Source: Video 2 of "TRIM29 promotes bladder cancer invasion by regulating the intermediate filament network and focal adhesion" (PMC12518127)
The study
The authors use human invasive bladder cancer cell lines, with TRIM29 present or removed by CRISPR-Cas9, to ask what this protein does in cell migration and invasion, including its relation to the intermediate filament protein keratin 14 (K14).

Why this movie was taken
It belongs to a set of four comparing wild-type and TRIM29-knockout UM-UC5 and UM-UC14 cells; this one shows knockout cells, probably UM-UC5 (the line is not stated for this file). Cells express mCherry-tagged K14 (red), on collagen-coated glass. A culture insert was removed to open a cell-free area for cells to migrate into. Live confocal imaging, 63x oil objective, single panel. The printed clock runs from 45 to 23:44, with no units; it is read here as hours:minutes, about 15 min per distinct frame, although the methods state 3-min intervals. Scale bar 50 µm.

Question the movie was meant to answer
In cells lacking TRIM29, how is K14 arranged, what shape do the cells take, and how do they move over time?

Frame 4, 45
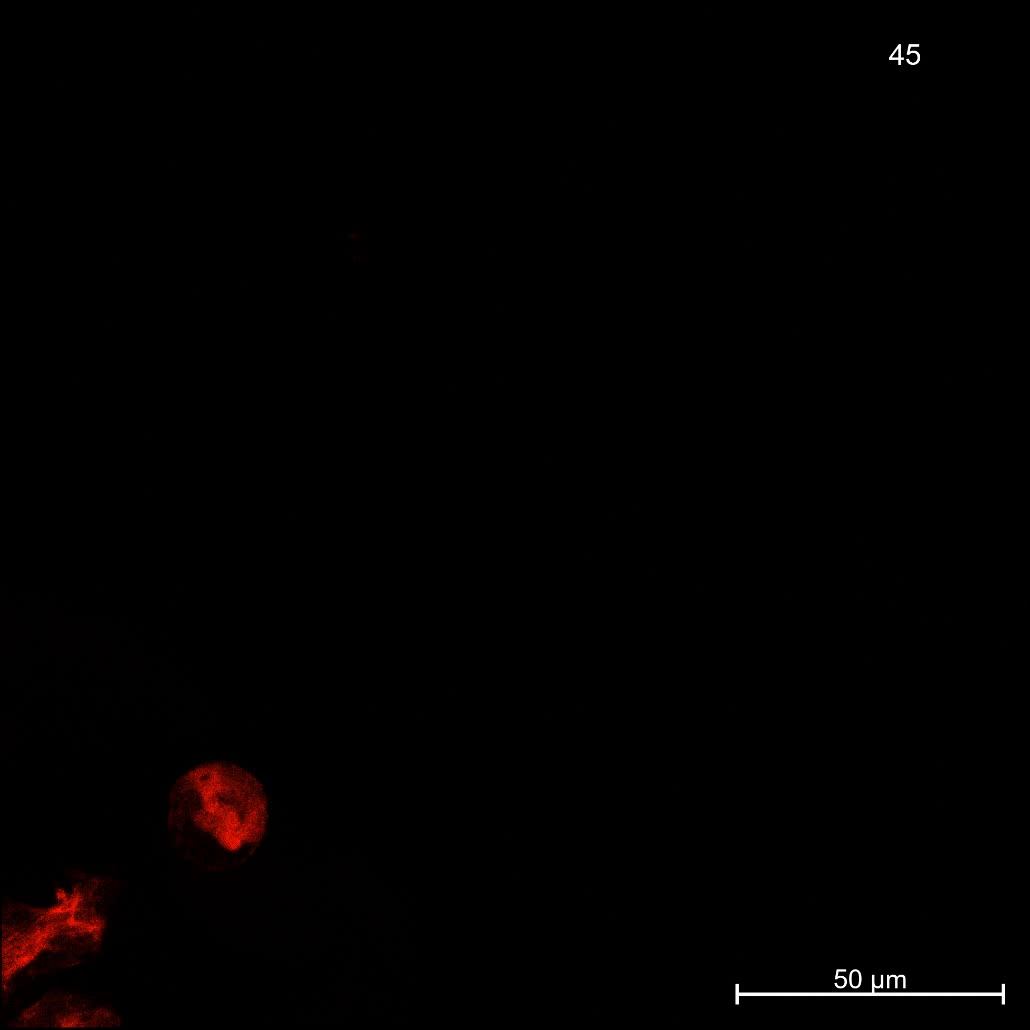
Keratin 14, a type I keratin, pairs with a type II partner, usually keratin 5, to build intermediate filaments, a tough, flexible network that surrounds the nucleus and reaches toward desmosomes and hemidesmosomes. In a crawling epithelial cell, actin drives the front forward and focal adhesions grip the collagen, while keratins, constantly remodelled, spread mechanical load. In squamous carcinoma work, TRIM29 binds keratins and influences their distribution, and its loss favours keratinocyte migration [PMC8720877]. Removing it here asks whether K14 organisation, cell shape and movement still fit together on open substrate.

The foremost knockout cell abruptly gives up its spread shape. At first it is about 60 µm long, with K14 cables along its margin and finer parallel filaments between them. By 29 it narrows to a dense spindle about 53 µm long, and by 45 it is a sphere about 18 µm across with K14 massed off-centre, so the last step takes no more than about 15 minutes. Such fast, complete retraction of a well-spread cell most likely means it is entering mitosis, when cells loosen adhesions and stiffen their cortex; detachment or damage cannot yet be excluded.

Its neighbour pushes roughly 8 µm into the field, with K14 bundles running lengthwise toward the open area and an irregular, branched front, and part of a third cell lies beside it. Unlabelled cells would be invisible. K14 can therefore still form cables without TRIM29.

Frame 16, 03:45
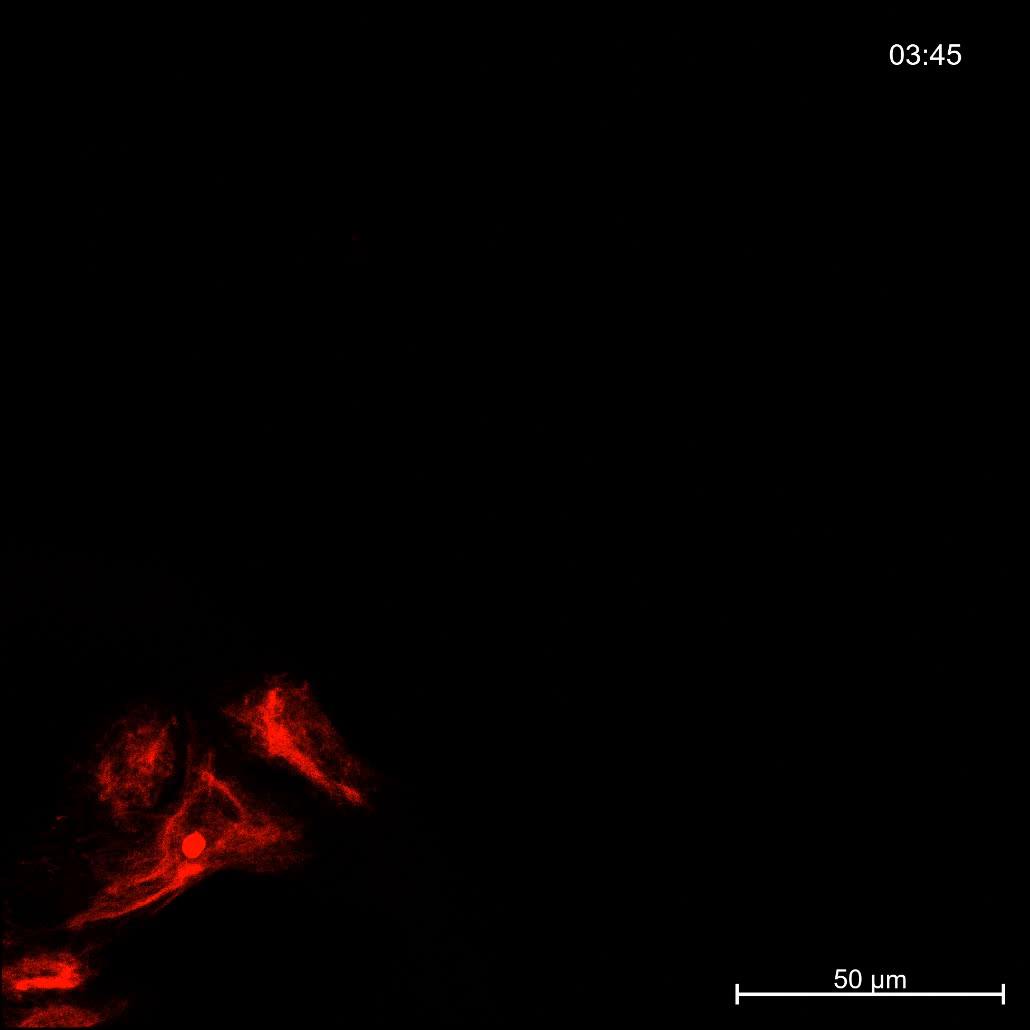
The rounded cell was dividing, which settles the earlier uncertainty. Its K14 mass shifted to one side by 01:15, two small, faint round profiles appeared by 01:45, and by 02:14 the daughters sat side by side as K14 rings around dark interiors, one much brighter. Both respread by 02:45 with a fibrous network and then separated. In other epithelial cells, phosphorylation loosens keratin filaments in mitosis and its reversal lets them reassemble; that probably happened here, although the dimming at 01:45 may partly be rounded cells leaving the focal plane. So reassembly and respreading within about half an hour do not require TRIM29.

Meanwhile the neighbour crawled in, its front advancing roughly 40 µm and now pushing between the daughters. It changed from broad, with a transverse K14 arc near the front, to angular, with bundles converging into a tapered rear. It carries a compact K14 body about 5 µm across, possibly an aggregate from tagged-keratin overexpression; without wild-type cells, it cannot be attributed to TRIM29 loss.

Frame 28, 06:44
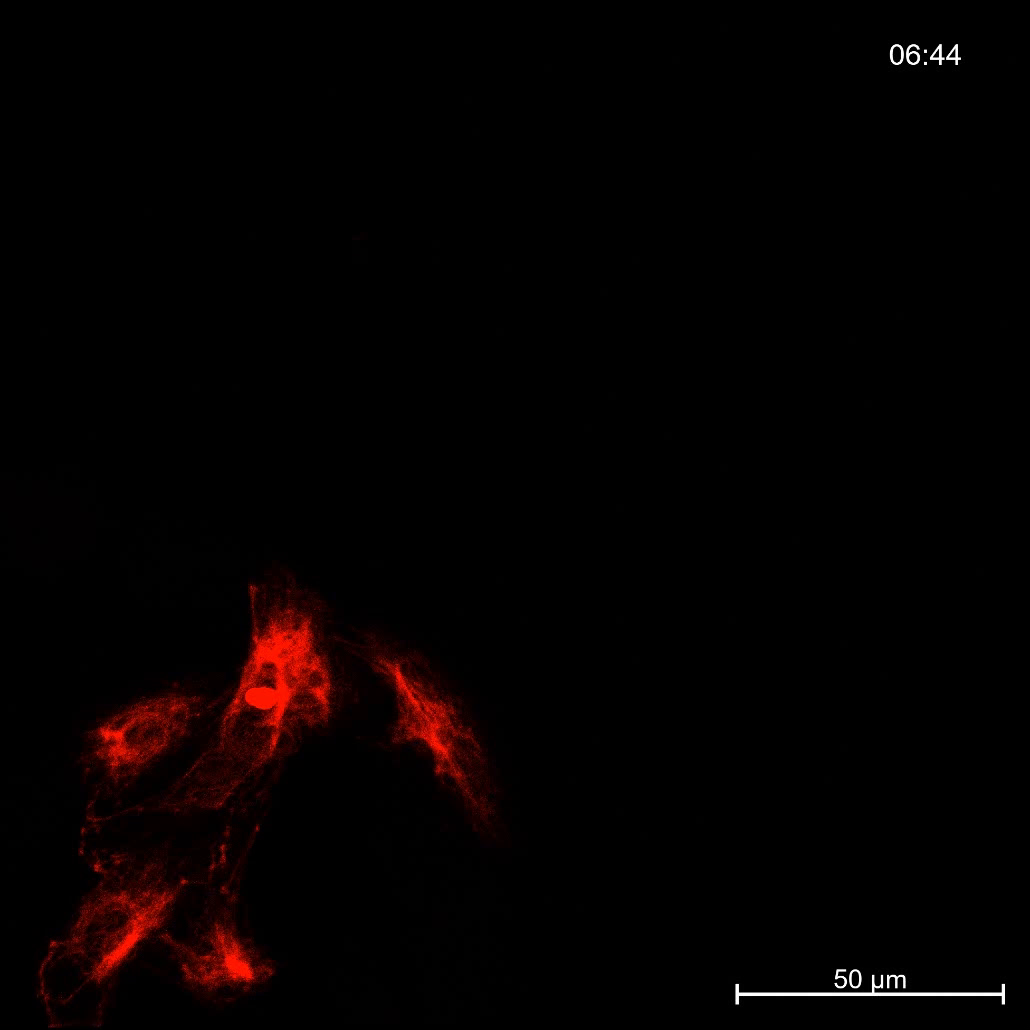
The cells now crawl in separately but close together, each rearranging its keratin as it goes. The cell between the daughters carries its compact K14 body about 30 µm forward in three hours, mostly before 05:45. Its K14 gathers into a thick bundle along the flank facing open substrate, then by 06:44 gives way to a dense frontal mesh with round gaps. Actomyosin tension probably gathers the filaments, and its release or redirection loosens them.

The daughters diverge: one stays nearly in place, ending with K14 around a dark, probably nuclear space; the other narrows into a spindle nearly 50 µm long by 06:14 and shifts about 25 µm roughly sideways to its bundles. An actin-rich lamella, invisible here, may lead it.

Two followers enter behind. Fine, beaded K14 strands lie between them and the cell ahead, and the beads travel more than 10 µm forward with the group between 04:30 and 06:44. They are therefore less likely to be retraction fibres fixed to collagen than keratin at follower margins or at contacts between cells.

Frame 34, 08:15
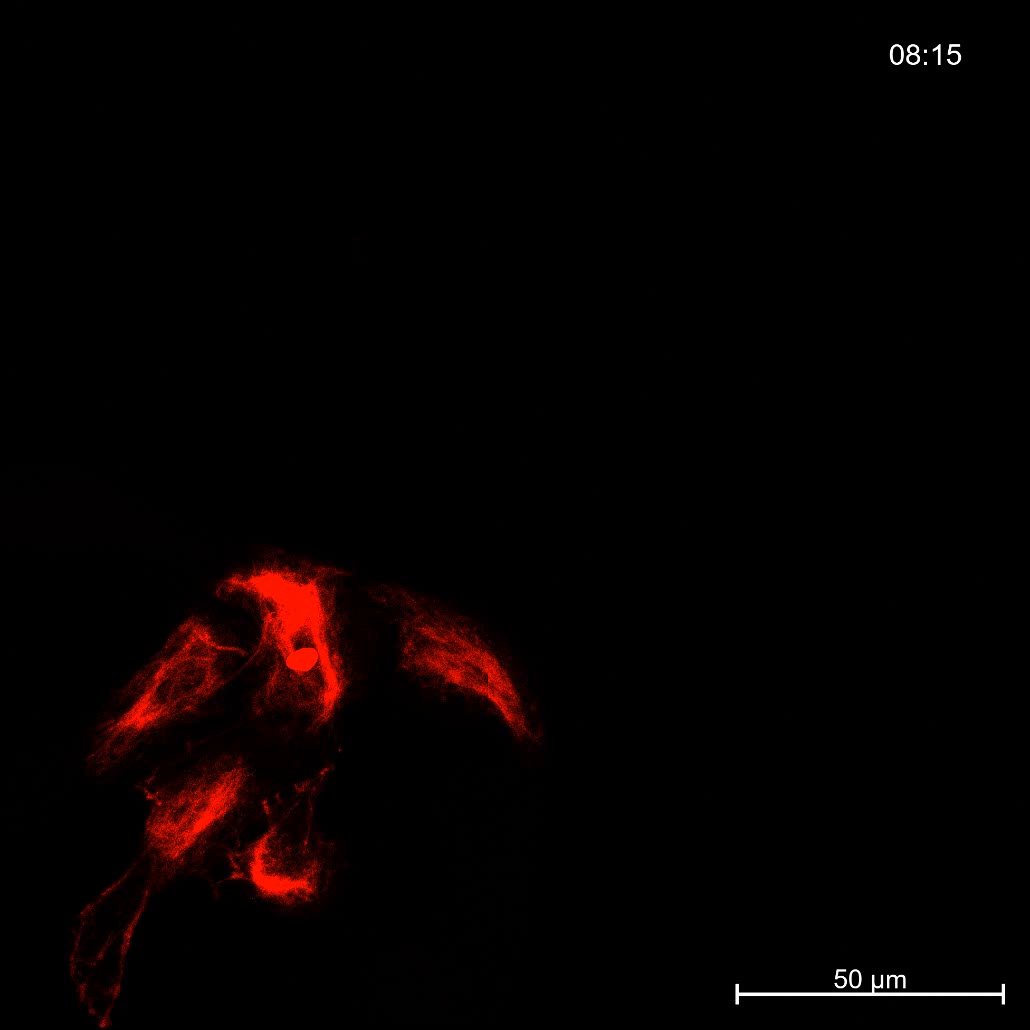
The group is closing up as the followers advance faster than the cell ahead of them. The first follower carries its K14 network about 25 µm forward in 90 minutes, drawing out two thin K14-containing strands behind it for about 30 µm. The strands run out at the field edge, so where they end, and whether that end is anchored, cannot be seen.

The second follower advances about 20 µm and gathers its K14 into a transverse bar, then a rear crescent. Beaded strands still reach from it toward the cell ahead and move forward with it, which fits keratin along its own margin.

The cell between the daughters instead pulls in its long rear while its front gains only a few micrometres. From 07:29 its K14 condenses frontally and along one flank, probably under actomyosin contraction, and its front then broadens. The less mobile daughter elongates forward, and from 07:59 a thin K14 process reaches from it toward this cell. Its sister keeps moving broadside, its K14 tightening at 07:14 and then fanning out.

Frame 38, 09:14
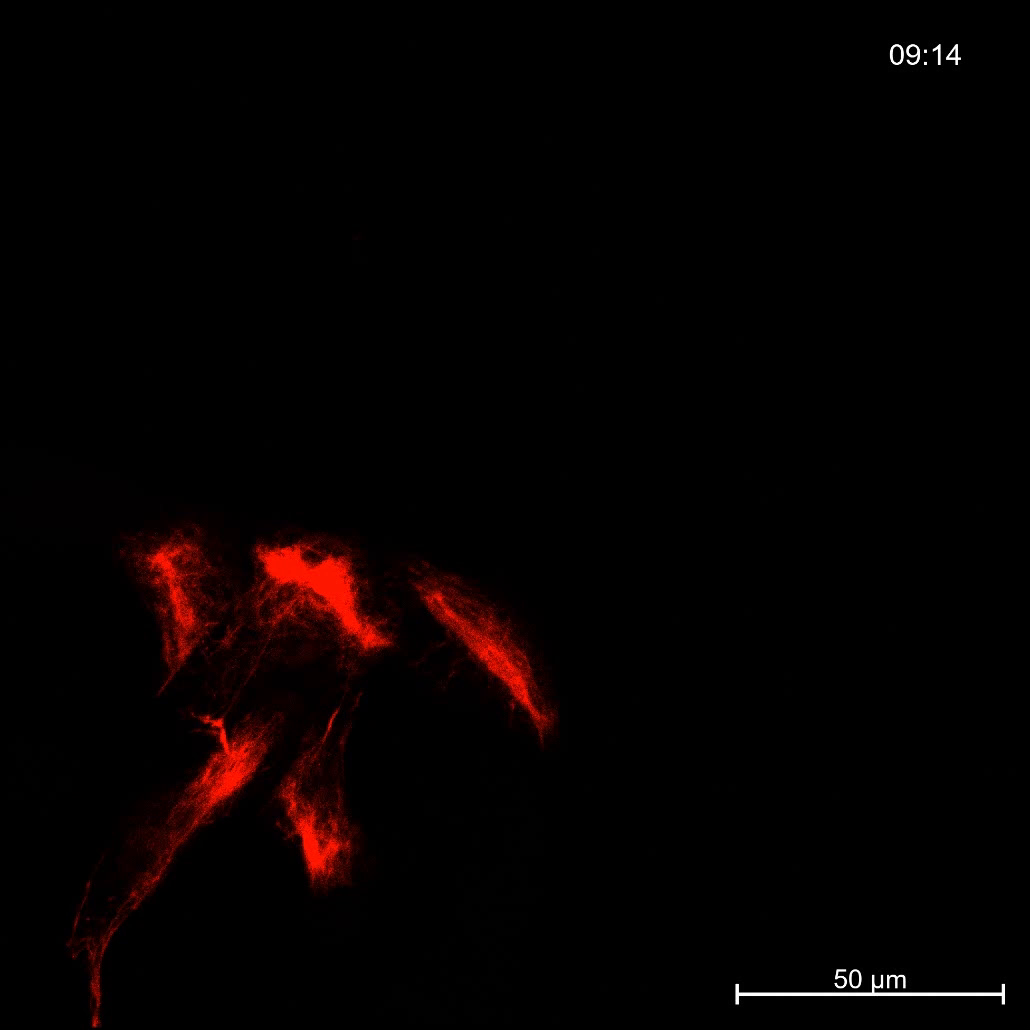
The cells are polarising toward the open area by different routes. The daughter at the leader's left flank turns from oblique to nearly front-facing; its K14 front advances about 17 µm and fans out while its rear follows, and the thin process toward the leader disappears. The other daughter mainly draws in its inner margin, packing K14 into a tighter spindle.

The leader's front gains only about 5 µm, but its compact K14 body moves about 10 µm by 08:59, then is lost in the dense frontal keratin; it may have merged, been masked or left focus. Fine filaments still trail behind, so contraction probably gathers only part of the network.

The second follower's rear crescent opens into lengthwise bundles as its strands reach about 13 µm forward with its rear nearly still, supporting the view that they belong to its margin. The first follower fills its tail with K14 while the paired strands converge.

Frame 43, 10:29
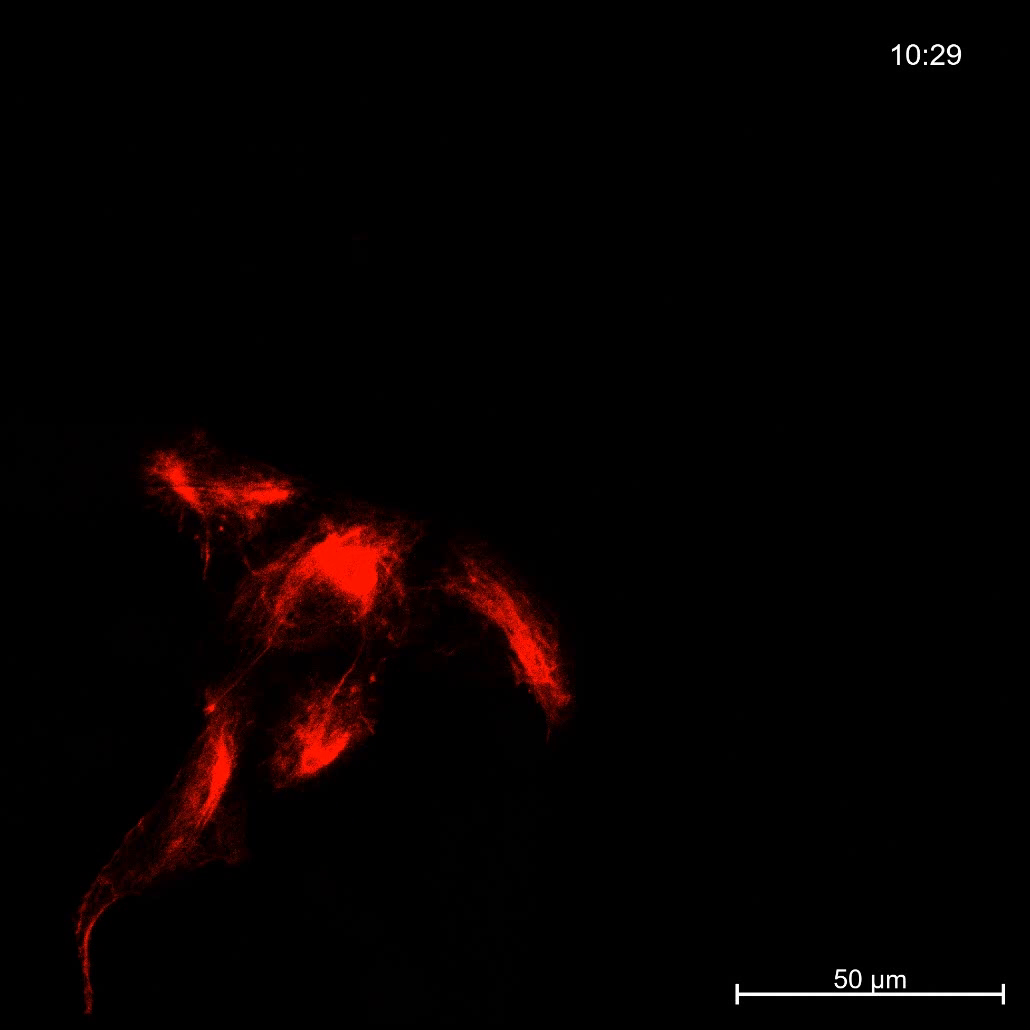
The left-flank daughter overtakes the leader and becomes the foremost cell, converting its K14 as it moves from a lengthwise bundle to a transverse arc by 09:45 and a broad bar by 09:59. Its K14 front gains about 17 µm, mostly by 09:45, and its rear catches up, leaving only a short tail. Actomyosin flow behind a wide lamella probably sweeps the filaments sideways, so turning and reorganising K14 do not require TRIM29.

The former leader nearly stalls, its K14 rounding into a central mass with a looser mesh around it. From its rear, fine K14 strands reach toward both followers. One meets a bright K14 hook that is continuous with the first follower's network until 09:45; by 09:59 a dark gap separates them, and the bright spot stays on the leader's strand with little movement. This may be a contact under tension, possibly desmosomal, that let go on the follower's side, though overlap or retraction fibres would look similar.

The second follower pulls its rear in about 19 µm, shortening and compacting. The first makes no headway: its tail end, now inside the field, stays nearly fixed from 09:45, consistent with an anchored rear. The other daughter bows into a crescent and shifts only slightly.

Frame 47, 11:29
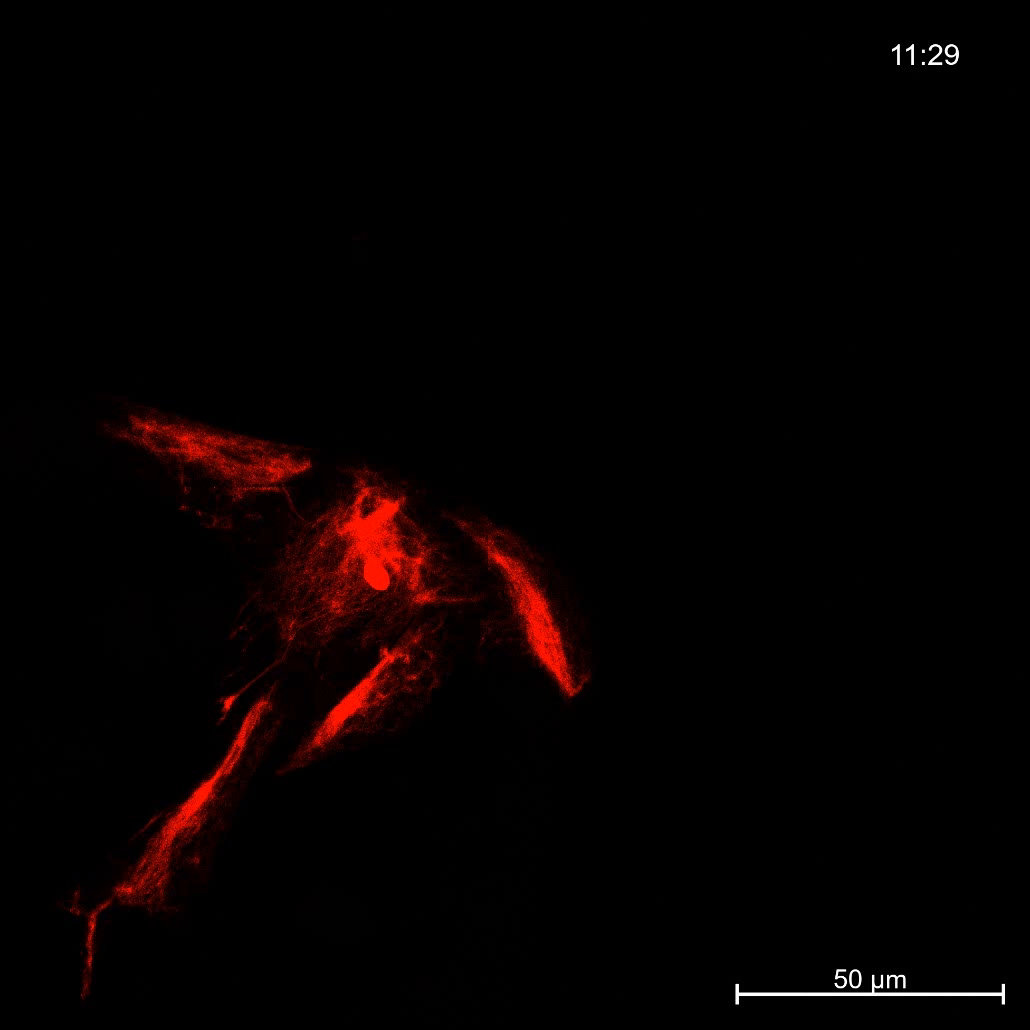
The cells are aligning their keratin into long cables, and all but the first follower gain ground. The left-flank daughter advances about 7 µm and spreads its K14 from a short bar into a fan of parallel filaments nearly 40 µm wide. The former leader resumes, its K14 front gaining about 8 µm as the central mass loosens into branches. That uncovers a smooth, roughly 5 µm body, probably the same K14 aggregate, which was therefore masked rather than merged.

The second follower remodels from a compact clump into a spindle with one thick bundle, probably as tension aligns its filaments, and its K14 shifts about 11 µm toward the space between the leader and the other daughter. The first follower thrusts its tip forward about 10 µm by 10:44, then draws it back; its K14 tightens into a 45 µm cable behind which a thin tail persists, its end moving only about 3 µm. Protrusion without rear release gives no lasting progress. The bright K14 spot stays on the leader's trailing strand as the follower's tip passes it, so it now belongs to the leader's rear.

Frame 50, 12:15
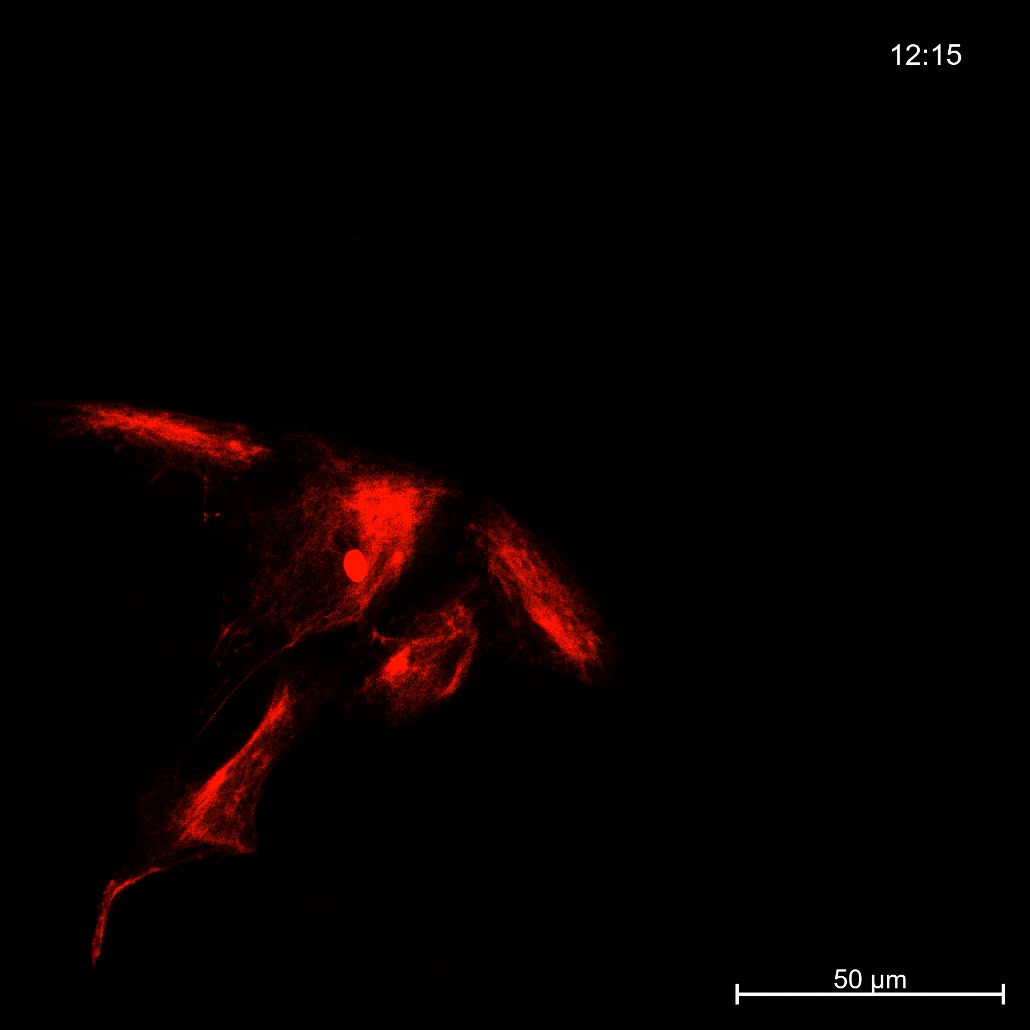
Rear retraction dominates this interval: the followers draw in their backs while the open edge gains little. The second follower pulls its K14 rear forward about 18 µm and its front about 10 µm, opening its single bundle into compact loops, probably as lengthwise tension is released. The first follower brings the rear of its K14 network up about 15 µm and widens into a wedge, but its tip gains only about 4 µm. Its thin tail also yields, the end moving about 6 µm. A sharp bend in the tail travels with it, so the bend is not itself a fixed adhesion.

The left-flank daughter slides about 8 µm sideways, leaving beaded strands behind as its fan compresses into a bar. The other daughter loosens its cable and edges outward. The former leader's K14 packs frontally and along its inner flank, while its compact body separates from the mass and stays intact, more like an aggregate than a remodelling filament bundle. The bright spot on its trailing strand moves about 10 µm rearward by 12:00 and is gone by 12:15, though the strand remains; keratin there is therefore mobile rather than held at a fixed anchor.

